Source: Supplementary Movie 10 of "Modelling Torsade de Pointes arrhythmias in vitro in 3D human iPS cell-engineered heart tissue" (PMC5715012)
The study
The authors build multi-layered cardiac tissue sheets from human iPS cell-derived cardiomyocytes and non-myocytes, lay them on multi-electrode arrays, add drugs that block the IKr potassium channel, and record contraction and extracellular field potential (EFP) together.

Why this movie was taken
It repeats the drug test with commercial cardiomyocytes (MiraCell, from another human iPS line) under 30 nM E-4031, an IKr blocker. There is no fluorescent marker: colours map motion amplitude computed by Motion Vector Prediction, over a purple background. Both panels show the same field, left with a higher signal threshold, right with a lower one. The dark dot grid is the 8 × 8 electrode array (150 µm spacing). The green trace below is the EFP; its axis is in seconds relative to the orange arrow at 0, apparently the current moment. No absolute clock is printed. Scale bar 1 mm.

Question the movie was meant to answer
How does contractile motion travel across the treated sheet over time, and how does it relate to the EFP?

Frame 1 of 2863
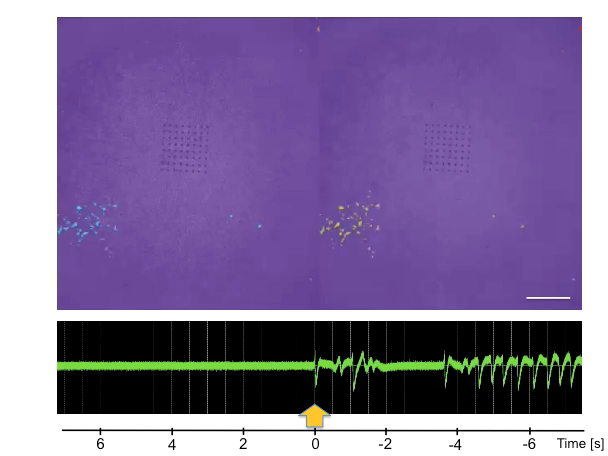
The tissue is a multilayered sheet of human iPS cell-derived cardiomyocytes lying on an electrode array. In such tissue, a spontaneous depolarisation normally spreads from cell to cell through gap junctions, and each action potential admits calcium that triggers sarcomere shortening. IKr (hERG) potassium current then helps repolarise the cells. E-4031 blocks it, which should prolong the action potential and favour early afterdepolarisations and re-entry. In beating clusters of human iPS cell cardiomyocytes, E-4031 did both in part of the preparations [PMC3396384]. The experiment asks whether contraction then crosses the sheet as an orderly wave or circulates.

The sheet is mostly still, probably at the very start of a beat. Above-threshold motion occupies a patch about 1.4 mm wide near one edge, some 3 mm from the array, plus a few isolated specks. At the arrow the EFP shows a sharp deflection beside a long flat stretch, yet the tissue over the electrodes is not moving detectably. Contraction lagging excitation would explain that mismatch. The patch may be near the beat's origin, or simply where motion first crosses threshold; one frame cannot decide.

The displayed trace also contains a short irregular burst, a pause, and a longer run of deflections roughly 0.35-0.45 s apart. Their sharp-then-slow shape suggests that the negative side of the axis is still to come, which scrolling should settle.

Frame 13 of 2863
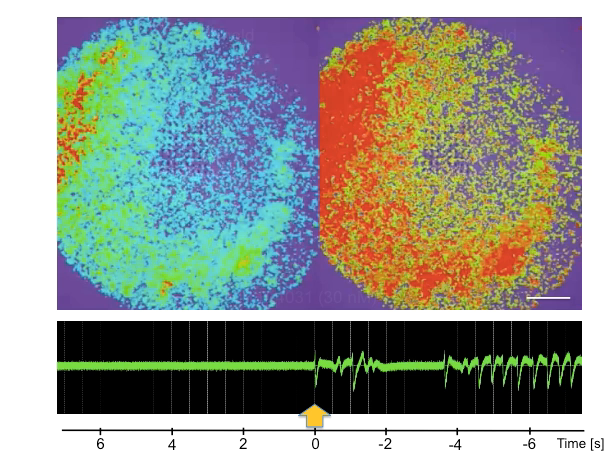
The cardiomyocytes are now contracting across nearly the whole sheet, probably because one excitation has spread through it. Motion covered the entry side and the adjoining rim first, and within about another 0.1 s passed the electrodes and reached the far side. That sequence fits a single fast sweep from at or beyond the cropped edge, and no circulating front is visible. The early patch therefore probably lay near the entry side, though it need not be the pacemaker.

Motion is strongest on that entry side and in spots along the rim, and weakest around the array. Uneven force, stiffness or attachment could cause this, and neighbours may also pull passive cells, so amplitude does not map excitation directly and the sweep gives only a rough idea of conduction speed.

The whole spread took about 0.2 s. The EFP has not scrolled in that time, although the tissue map has been changing throughout, so the trace position is a coarse clock. The faint "…031 (30 nM" caption supports E-4031 treatment.

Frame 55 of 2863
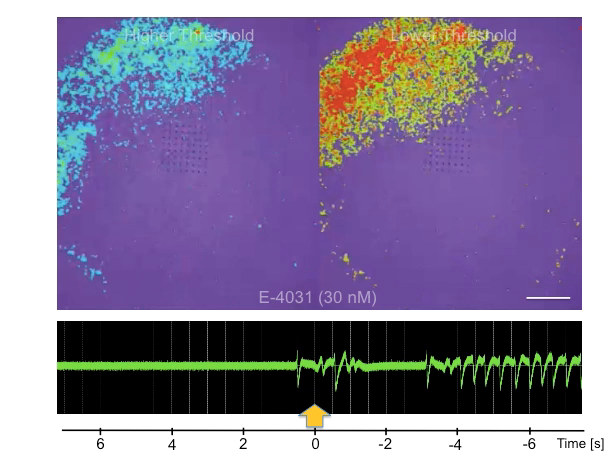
The cardiomyocytes have passed through two sweeps of movement and are now quiet except along the entry side and its adjoining rim. Movement left the entry side for the rim and far side, returned to the entry side, and crossed to the far side again about 0.33 s after the first sweep. The same order twice fits contraction followed by relaxation, since cells excited first should also relax first, although a second weak activation is possible. Amplitude carries no direction, so shortening and relaxation look alike.

As the second sweep died away over the electrodes, the upper part of the entry side began to move afresh about 0.75 s after the beat started. That is close to a small secondary EFP deflection, so this tissue was probably re-excited by an early afterdepolarisation under IKr block rather than simply relaxing late. No front visibly circulates.

The EFP steps forward by half a second at a time. Its first step confirms that the negative side of the axis is still to come and that quiescence preceded this beat. By frame count the tissue is about 0.9 s into the beat, after two small secondary deflections and just before a larger one.

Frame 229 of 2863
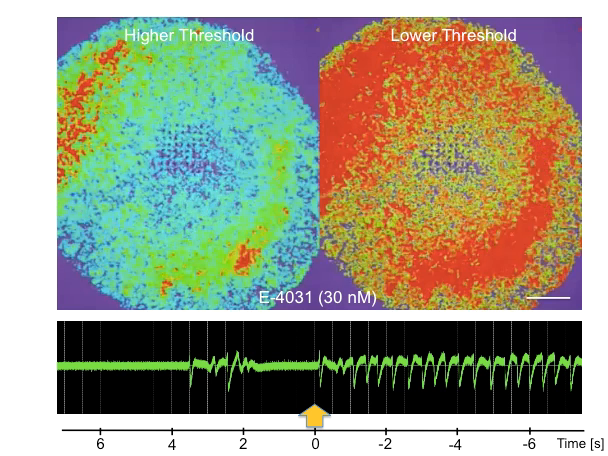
The tissue has finished one prolonged, irregular beat, paused, and is now contracting as a whole again. Before the pause, the entry side kept moving and pulsed several times, while separate movement appeared first at the far upper rim and then along the lower rim and far lower corner; the array area was nearly still. This favours repeated local activation, probably triggered by early afterdepolarisations, over fading relaxation alone, although passive recoil remains possible. In other human iPS cell cardiomyocyte clusters given E-4031, early afterdepolarisations were accompanied by early aftercontractions [PMC3396384]. The patches appeared in different places without forming a continuous front around the rim.

Movement stopped about 2.2-2.3 s after the first deflection, a few tenths of a second after the EFP burst had faded, so mechanical and electrical disturbances last similarly long. The sheet then stayed quiet for about 1.3 s, consistent with repolarised cells awaiting a new trigger.

The new contraction again begins at the entry side and is weakest around the array, now with a strong far-side band. It starts at about the time of the next EFP deflection, near 3.6-3.7 s; the stepped trace makes it look slightly early. The faster run is still ahead.

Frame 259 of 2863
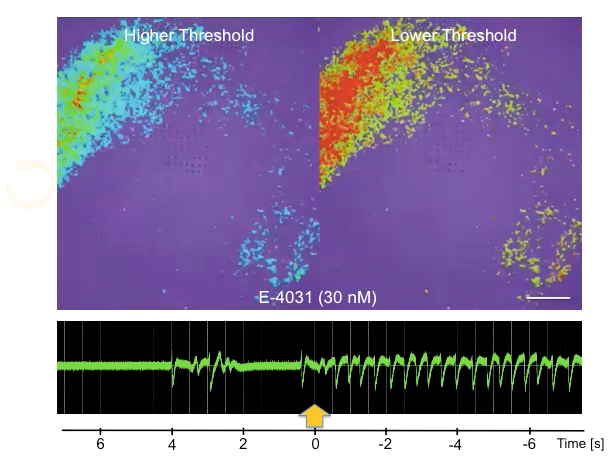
The cardiomyocytes have probably contracted and relaxed once, and tissue on the entry side is now being re-excited. Two sweeps crossed the sheet in the same direction, about 0.33 s apart: motion shifted from the entry side to the far-side band, strengthened again at the entry side, then moved to the far side a second time. The first beat had the same sequence and spacing, so contraction followed by relaxation is the simplest reading.

By the end of the second sweep the entry side had nearly stopped; its upper part then moved strongly again while the array area stayed still. This repeats what the first beat did at the same stage, and supports new activation rather than late relaxation. An early afterdepolarisation under IKr block could start it, although re-entry from outside the view remains possible.

By frame count this is about 0.6 s after the beat's first deflection, among its small secondary deflections and just before the fast run; the stepped trace shows a slightly earlier moment. A curved arrow fading in beside the entry side suggests the authors see rotation starting, but no full circuit has yet occurred.

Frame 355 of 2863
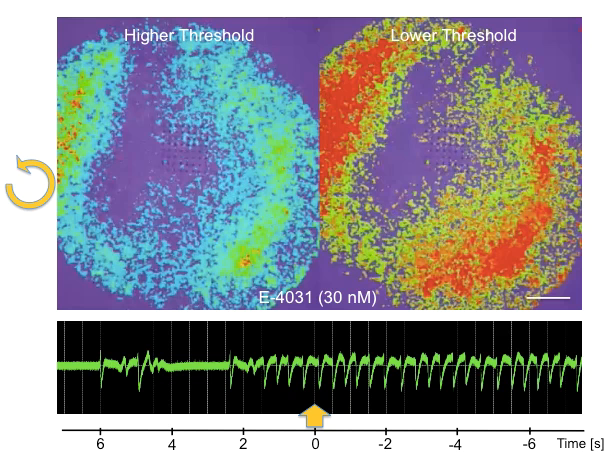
The sheet has gone from an irregular beat into a fast, sustained rhythm. About 1.6 s have passed; the last secondary deflections gave way to large ones roughly 0.35-0.4 s apart (near 160 per minute), with no flat pause. Some tissue is always moving, so the whole sheet no longer rests together.

The change began with scattered activity rather than one clean wave. While the entry side moved, a separate patch appeared at the far upper rim, then another along the rim below the entry side, joined to it by a faint strip near the array. Movement next took in the upper rim and the far side, the entry side strengthened, and the lower rim and far lower corner followed. Separate activations meeting unevenly recovered tissue would be a plausible way to start re-entry, since IKr block delays repolarisation, but a rapid focus could also produce this. The order of movement did not consistently favour either direction of rotation. The authors' drawn arrow is counterclockwise, while their legend calls the wave clockwise, so the labels do not settle it.

Cells over the electrodes move little, yet the EFP deflects strongly there, so low motion does not mean unexcited tissue.

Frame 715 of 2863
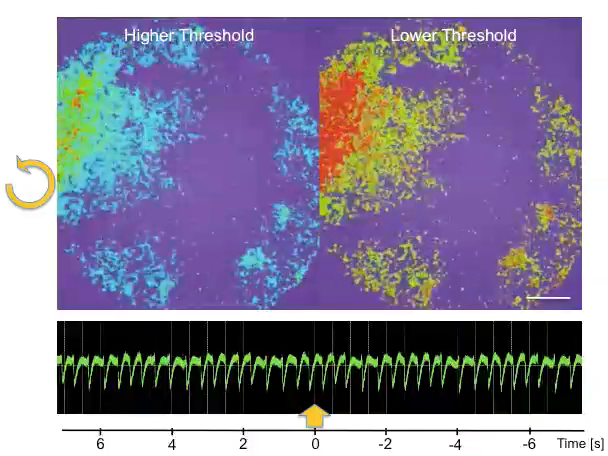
The sheet is sustaining the tachycardia. About 6 s have passed with no pause, and one large deflection per cycle shows that cells over the electrodes are captured each time. Intervals run from 0.31 to 0.47 s and average 0.39 s, about as fast as at onset. Despite IKr block, action potentials must be short enough for each new activation, probably helped by rate-dependent shortening and other potassium currents such as IKs. In human iPS cell cardiomyocytes, E-4031 favoured early afterdepolarisations at slow rather than fast rates [PMC3396384].

Compared every 0.08 s, movement steps around the rim counterclockwise about four times more than clockwise, agreeing with the authors' drawn arrow and favouring rotation over a fixed focus. Relaxation also registers and the map does not repeat cleanly at the EFP rate, so this is support rather than proof. The zone of strongest movement itself drifts more slowly, mostly clockwise, taking about 3 s per round. Slightly late EFP beats recur every 2.3-2.7 s, on a similar timescale, as a meandering circuit could produce.

The entry side usually moves but fell nearly still twice for a moment, so it is not continuously active. The still area beside the array also moves at times, so it is not a permanently inactive core; it could be a core that wanders.

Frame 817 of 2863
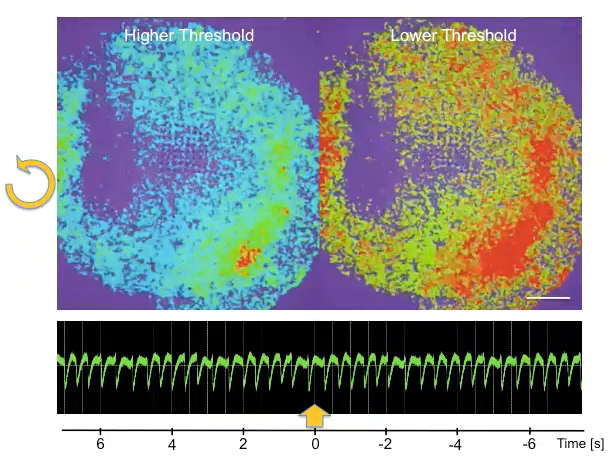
The sheet keeps up the tachycardia, and its strongest movement is now travelling around the visible rim. Over about 1.7 s, four to five cycles, entry-side motion was joined by both adjoining rims in a C open toward the far side. In the last quarter of a second, less than one cycle, the strongest movement passed from the rim below the entry side to the lower rim, the far lower corner and the far side, until nearly the whole sheet moved. That progression is counterclockwise, as the authors' arrow shows, and the same bias runs through this stretch. Re-entry around a core inside the view would give this order. A smaller circuit near the entry side, or a rapid focus with uneven spread, is still possible.

The still strip between entry side and array was moving shortly before, so it is probably passing between shortening and relaxation, or marks a core that shifts.

EFP deflections remain one per cycle. One interval reached about 0.45 s just before this widespread movement, against about 0.36 s on average, so the rhythm persists without being perfectly regular.

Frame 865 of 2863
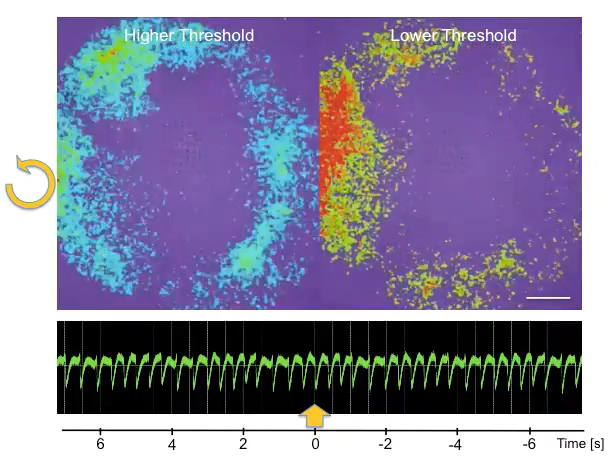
The cardiomyocytes remain in tachycardia, but their motion has changed from nearly sheet-wide to peripheral. The array area and its surroundings moved at first, then fell almost still within about 0.8 s (roughly two cycles). The EFP keeps its one large deflection per cycle, so these cells are still excited and only their detectable shortening has declined. Two slightly long intervals, about 0.45 s, lay at the start, so more calcium reloading may have strengthened those beats, with weaker contractions following.

Along the rim, strong movement passed once more from the far lower corner up the far side. It then became a thin ring with the middle of the entry side strongest, and that part now alternates with an upper entry-side corner and far-side band. The first step again runs counterclockwise. The later alternation could be rotation, or contraction followed by relaxation, because the patches brighten and fade largely in place. The two panels briefly show different states, probably one map update apart.

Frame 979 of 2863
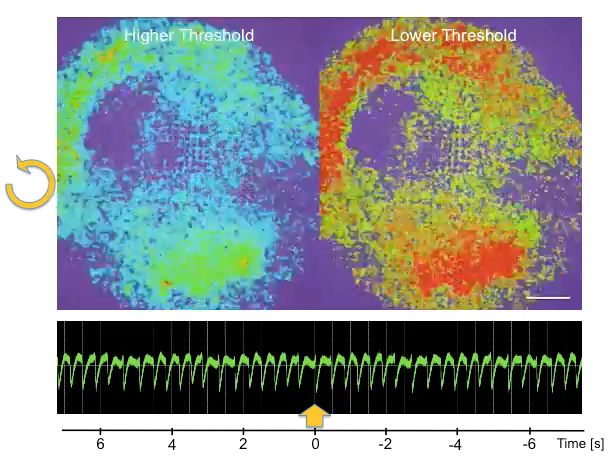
The cardiomyocytes are still in tachycardia, and movement has gone from peripheral back to almost sheet-wide, now including the array. The current, widespread movement falls at a slightly longer EFP interval, about 0.47 s against 0.37 s on average here, as the one at frame 817 did. Such intervals recur about every 2.7 s (roughly seven beats) along the trace so far. This supports my earlier suggestion that extra recovery time allows more calcium reloading and a stronger beat. The regular grouping could reflect a meandering circuit, which would change both when the wave reaches the electrodes and where contraction is widespread, or periodically slowed conduction.

Movement filled the entry side and both adjoining rims, then appeared on the far side while one rim fell quiet. That rim resumed at its entry-side corner and then along its length, as far-side movement shifted toward the opposite rim. Step by step, the order through this stretch is mainly counterclockwise, in agreement with the authors' arrow, although a focus with uneven spread could mimic part of it. The still island beside the array was moving earlier, so it is not a fixed core. Both panels agree again, so their mismatch was temporary.

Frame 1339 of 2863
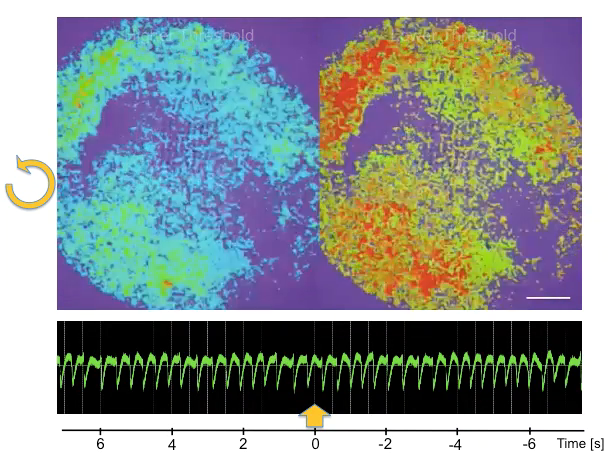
The cardiomyocytes keep up the tachycardia through about 6 s, still with one large deflection per cycle and no pause, so the arrhythmia is stable rather than breaking up or stopping. Intervals average 0.39 s, with late beats of about 0.47 s near 19 and 21.5 s. Sheet-wide movement followed them, including now, with strong motion on the lower rim and upper entry side and the same still pocket beside the array. Between late beats, movement withdrew to the rim and the array area lay still for up to about 0.8 s, or two beats, while the EFP kept deflecting. Stillness lasting whole beats is hard to explain by contraction phase alone, so my suggestion of weaker contraction after short intervals is supported.

Movement around the rim again steps mainly counterclockwise from one moment to the next, as the authors' arrow shows. At the same time the zone of strongest movement drifts steadily clockwise, about one round in 3 s, close to the spacing of the late beats. A rotating wave whose centre meanders would link these two, though a focus at the entry side with changing spread is not excluded. The pocket moved partly in between, so it is not a fixed core.

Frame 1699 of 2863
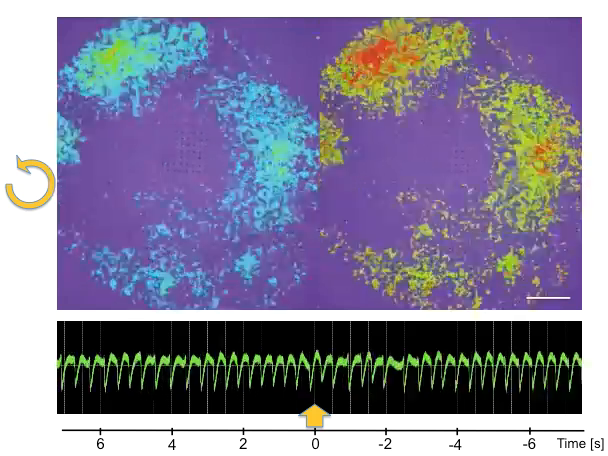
The cardiomyocytes carried the tachycardia through another 6 s, about 17 beats, and its regularity is now starting to loosen. A late beat near 25 s was accompanied by almost sheet-wide movement. The rhythm then became slightly faster and more even, about 0.34 s between beats, and movement shrank. The array area has been still for about 2.5 s, some seven beats, and the far side was nearly still for close to a second, although the EFP deflected every cycle. These cells are excited but barely shorten, perhaps because short intervals limit calcium reloading, or because the centre of a rotating wave lies near the array.

The deflections at the arrow are now shallower, with a taller positive peak between them, and a flattened interval lies about 2.5 s ahead. Probably the wave now arrives from a slightly different direction or with changed conduction, as a meandering circuit would cause, though an uneven focus could do the same.

The strongest movement went from nearly sheet-wide to a C on the entry side, then to the upper rim and far side, with the entry side almost silent. That slow shift is clockwise, while the beat-to-beat steps remain mainly counterclockwise. Activity on the entry side is therefore not continuous.

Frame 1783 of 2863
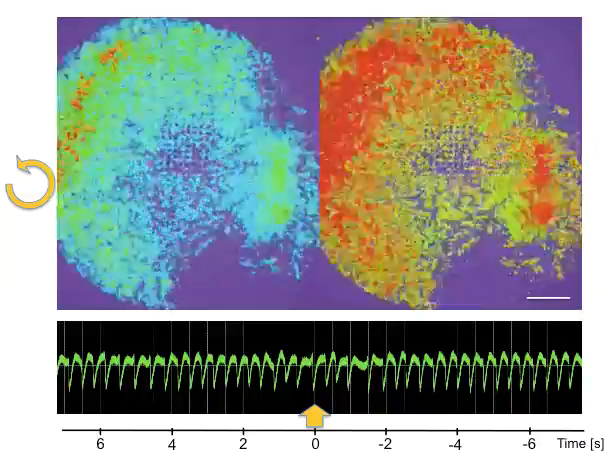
The cardiomyocytes are still in tachycardia, but one beat came late and was accompanied by a strong, almost sheet-wide movement. About 1.4 s have passed. The interval ending near the arrow is about 0.45 s, against about 0.35 s for the beats before it, and movement now reaches its highest level along the entry side and includes the array. The array area had been still for about 3.3 s, roughly nine beats, although the EFP kept deflecting. Its return at a late beat adds to the idea that longer recovery lets cells reload calcium, and a shift in the wave's route could also contribute.

Before this, most tissue fell nearly still. Movement then spread from the upper rim down the entry side, while a new patch climbed from the far lower corner up the far side, and the two met in the present sheet-wide movement. Both shifts run counterclockwise, as the authors' arrow shows, and reverse the slow drift in my frame 1699 note. This is what a rotating wave would give, although two activation sites could look similar. A longer flat interval is still about 1-1.5 s ahead.

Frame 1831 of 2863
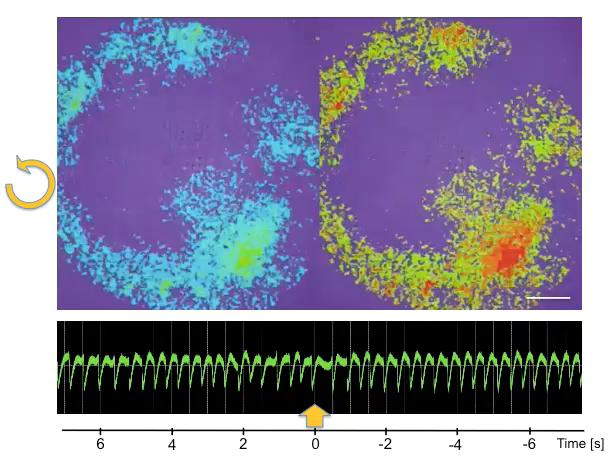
The cardiomyocytes stay in tachycardia, but the strong, sheet-wide contraction was not sustained. Over about 0.8 s the next two intervals were short, about 0.28-0.36 s, and movement withdrew from the array to the rim. The centre then stayed nearly still for at least a full beat although the EFP kept deflecting. Contraction phase alone explains that poorly; the late beat probably had extra calcium to release, and the early ones after it had less.

Along the rim, strong movement on the upper entry side alternated with movement at the lower rim and far lower corner. That corner strengthened again, as now, after about 0.4 s, close to one EFP cycle. This fits one repeating driver, but the patches swell and fade largely in place here, so this short stretch does not itself show circulation.

The flattened EFP interval now arriving is about 0.55 s, the longest of the run so far. If recovery time sets strength, the beat ending it should again be strong and widespread.

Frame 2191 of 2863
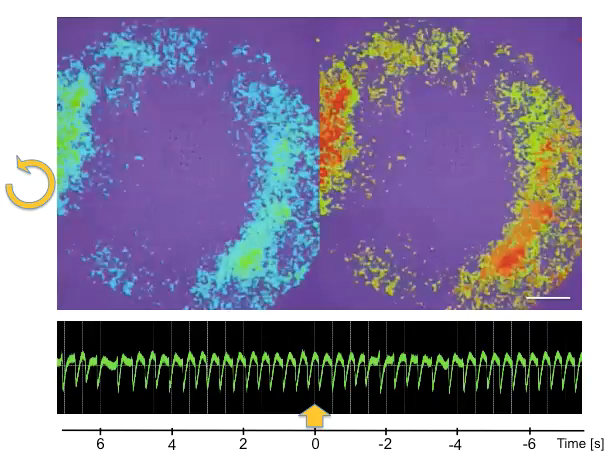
The cardiomyocytes have settled back into steady tachycardia after one late, strong beat. The flattened interval lasted about 0.56 s, the longest of the run. Movement shrank to the entry side, then swept from there across the array to the far side within about 0.2 s and covered almost the whole sheet, much as the first beats did. This fits tissue that had more time to recover, conducting and contracting more fully.

After that, the intervals returned to about 0.35 s and became nearly even, and movement fell to a lower, mostly peripheral level. The array area was still for about a second at a time and moved weakly in between, in a cycle of roughly 1.5 s, or four beats, while its EFP deflected every beat. Shortening there is therefore not detected with every excitation. Calcium release that varies from beat to beat, or a wave centre that moves toward and away from the array, could cause this.

The order of movement around the rim is no longer clearly biased in either direction over this stretch. The one strong sweep was across the sheet, not around it, so the wave may have been interrupted and re-formed, or its route changed. Rotation is less well supported here than before.

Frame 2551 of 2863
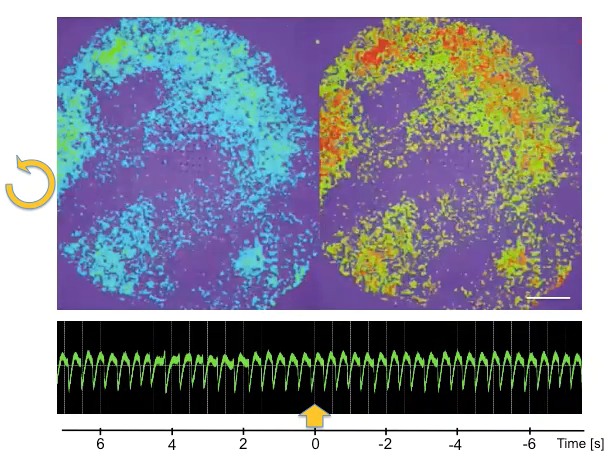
The cardiomyocytes sustain the tachycardia, but a few slightly late beats interrupt the steady rhythm. Over 6 s the intervals average about 0.36 s, and an irregular group roughly 2 s long ends in one of about 0.47 s, followed by even deflections again. The driver, re-entrant or focal, was probably delayed rather than stopped, for instance by slowed conduction or a small meander.

Movement changed with the rhythm. Before the group, the array area lay still for over a second. As the group began, movement spread over most of the sheet, including the array. At the latest beat it passed from the entry side across to the lower rim and far side within about a quarter of a second, giving the most widespread motion of this stretch. It then withdrew to the rim. Strong movement again went with longer recovery, which favours a real dependence of contraction on interval, although a changing route could contribute.

Step by step, movement around the rim is again mainly counterclockwise, as the authors' arrow shows. Now the upper rim and far side dominate. The still island near the upper entry side moved earlier, so it is not a fixed core.

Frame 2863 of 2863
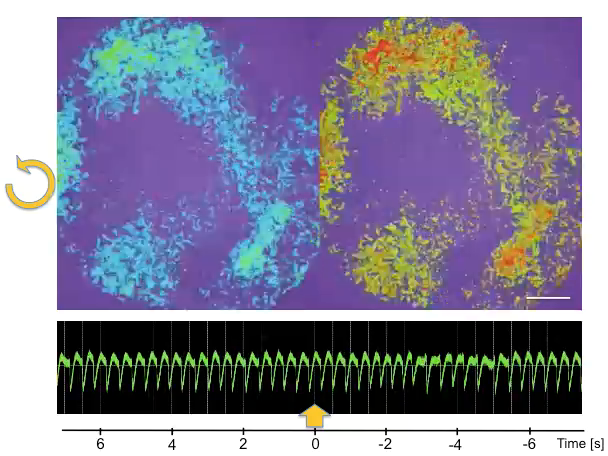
The cardiomyocytes are still in tachycardia when the movie ends, about 48 s after it began, without stopping or breaking up. Over the last 5 s the intervals are nearly even, 0.31-0.39 s, so the driver has recovered its steady rhythm. Another small irregular group lies 3-5 s ahead on the trace, suggesting that its timing is disturbed repeatedly, as a meandering circuit or unstable focus could do.

Without a late beat, movement formed broad rings that spread over much of the sheet at times, but the array area moved only weakly and was still about three quarters of the time. Earlier late beats moved it about twice as strongly at their peak. Longer recovery is therefore not needed for broad motion, but it still goes with the strongest motion at the centre. Movement alternated between the entry side with a far-side band and the upper rim with the far lower corner, as now. In this last stretch neither direction of rotation dominates.

The large still centre moved earlier, so it is not a fixed core. The movie shows sustained, repeating contraction after an early-afterdepolarisation-like burst under E-4031. Earlier stretches support a counterclockwise, meandering re-entry, but a rapid focus is not fully excluded.

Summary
Cardiomyocytes in this sheet are electrically coupled, so excitation spreads between them and triggers calcium-driven shortening. IKr normally helps end each action potential; E-4031 blocks it. At 0 s on the EFP, one irregular beat began and swept nearly the whole sheet from the entry side in about 0.2 s. Small secondary deflections, probably early afterdepolarisations, accompanied local reactivation for about 2.2 s, and then the tissue rested for about 1.3 s. A second beat near 3.6-3.7 s began similarly, but by about 4.6 s it had passed, through scattered local activity, into a fast rhythm averaging 0.37 s per beat (about 160 per minute). This tachycardia lasted to the end, at about 48 s, with no pause or breakup. Late beats of about 0.45-0.56 s recurred, roughly every 2.7 s in the first half, and strong, widespread movement tended to go with them. In between, movement was often confined to the rim while the electrodes still recorded every beat.

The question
The movie answers it partly. The early beats crossed the sheet in order from the entry side to the far side (frames 1–13 and 229–259). During much of the tachycardia, movement compared every 0.08 s stepped around the rim counterclockwise about four times more than clockwise (frames 355–1831 and 2191–2551), while the zone of strongest movement drifted slowly clockwise at first (to about frame 1699). This supports a rotating, meandering wave that follows the authors' drawn arrow; their legend, however, says clockwise. Direction was not clear at onset, in frames 1831–2191, or at the end. Contraction and relaxation both register and the map does not repeat cleanly at the EFP rate, so rotation is probable, not proven. The EFP link is clear in three ways: movement stopped in the pause, became continuous with the fast run, and was more widespread at longer intervals.

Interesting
1. Two similar onsets had different outcomes: the first burst ended itself, while the second became tachycardia (frames 55–355). In both, the entry side was reactivated about 0.6-0.75 s after the beat began. Incomplete recovery after the first burst, or a different trigger site, could explain the difference. The difference is certain, the cause a guess. Voltage and calcium imaging over many onsets, with paced pauses of varied length, would test it.

2. Late beats and strong movement went together (frames 817, 979, 1339, 1783, 1871, 2431). Longer calcium reloading could strengthen contraction, or a meandering circuit could alter both timing and spread. The association is clear (correlation about 0.6 over 112 beats), its cause not. Pacing at fixed intervals with an occasional late beat, during calcium imaging, would separate the two.

3. Cells over the electrodes often moved little while the EFP deflected every cycle, once for about 3.3 s or nine beats (frames 1546–1741). Beat phase cannot easily explain that. Weak calcium release at short intervals, stiffness, or a nearby wave centre could. The mismatch is clear. Calcium imaging beside voltage mapping from all 64 electrodes would distinguish these.

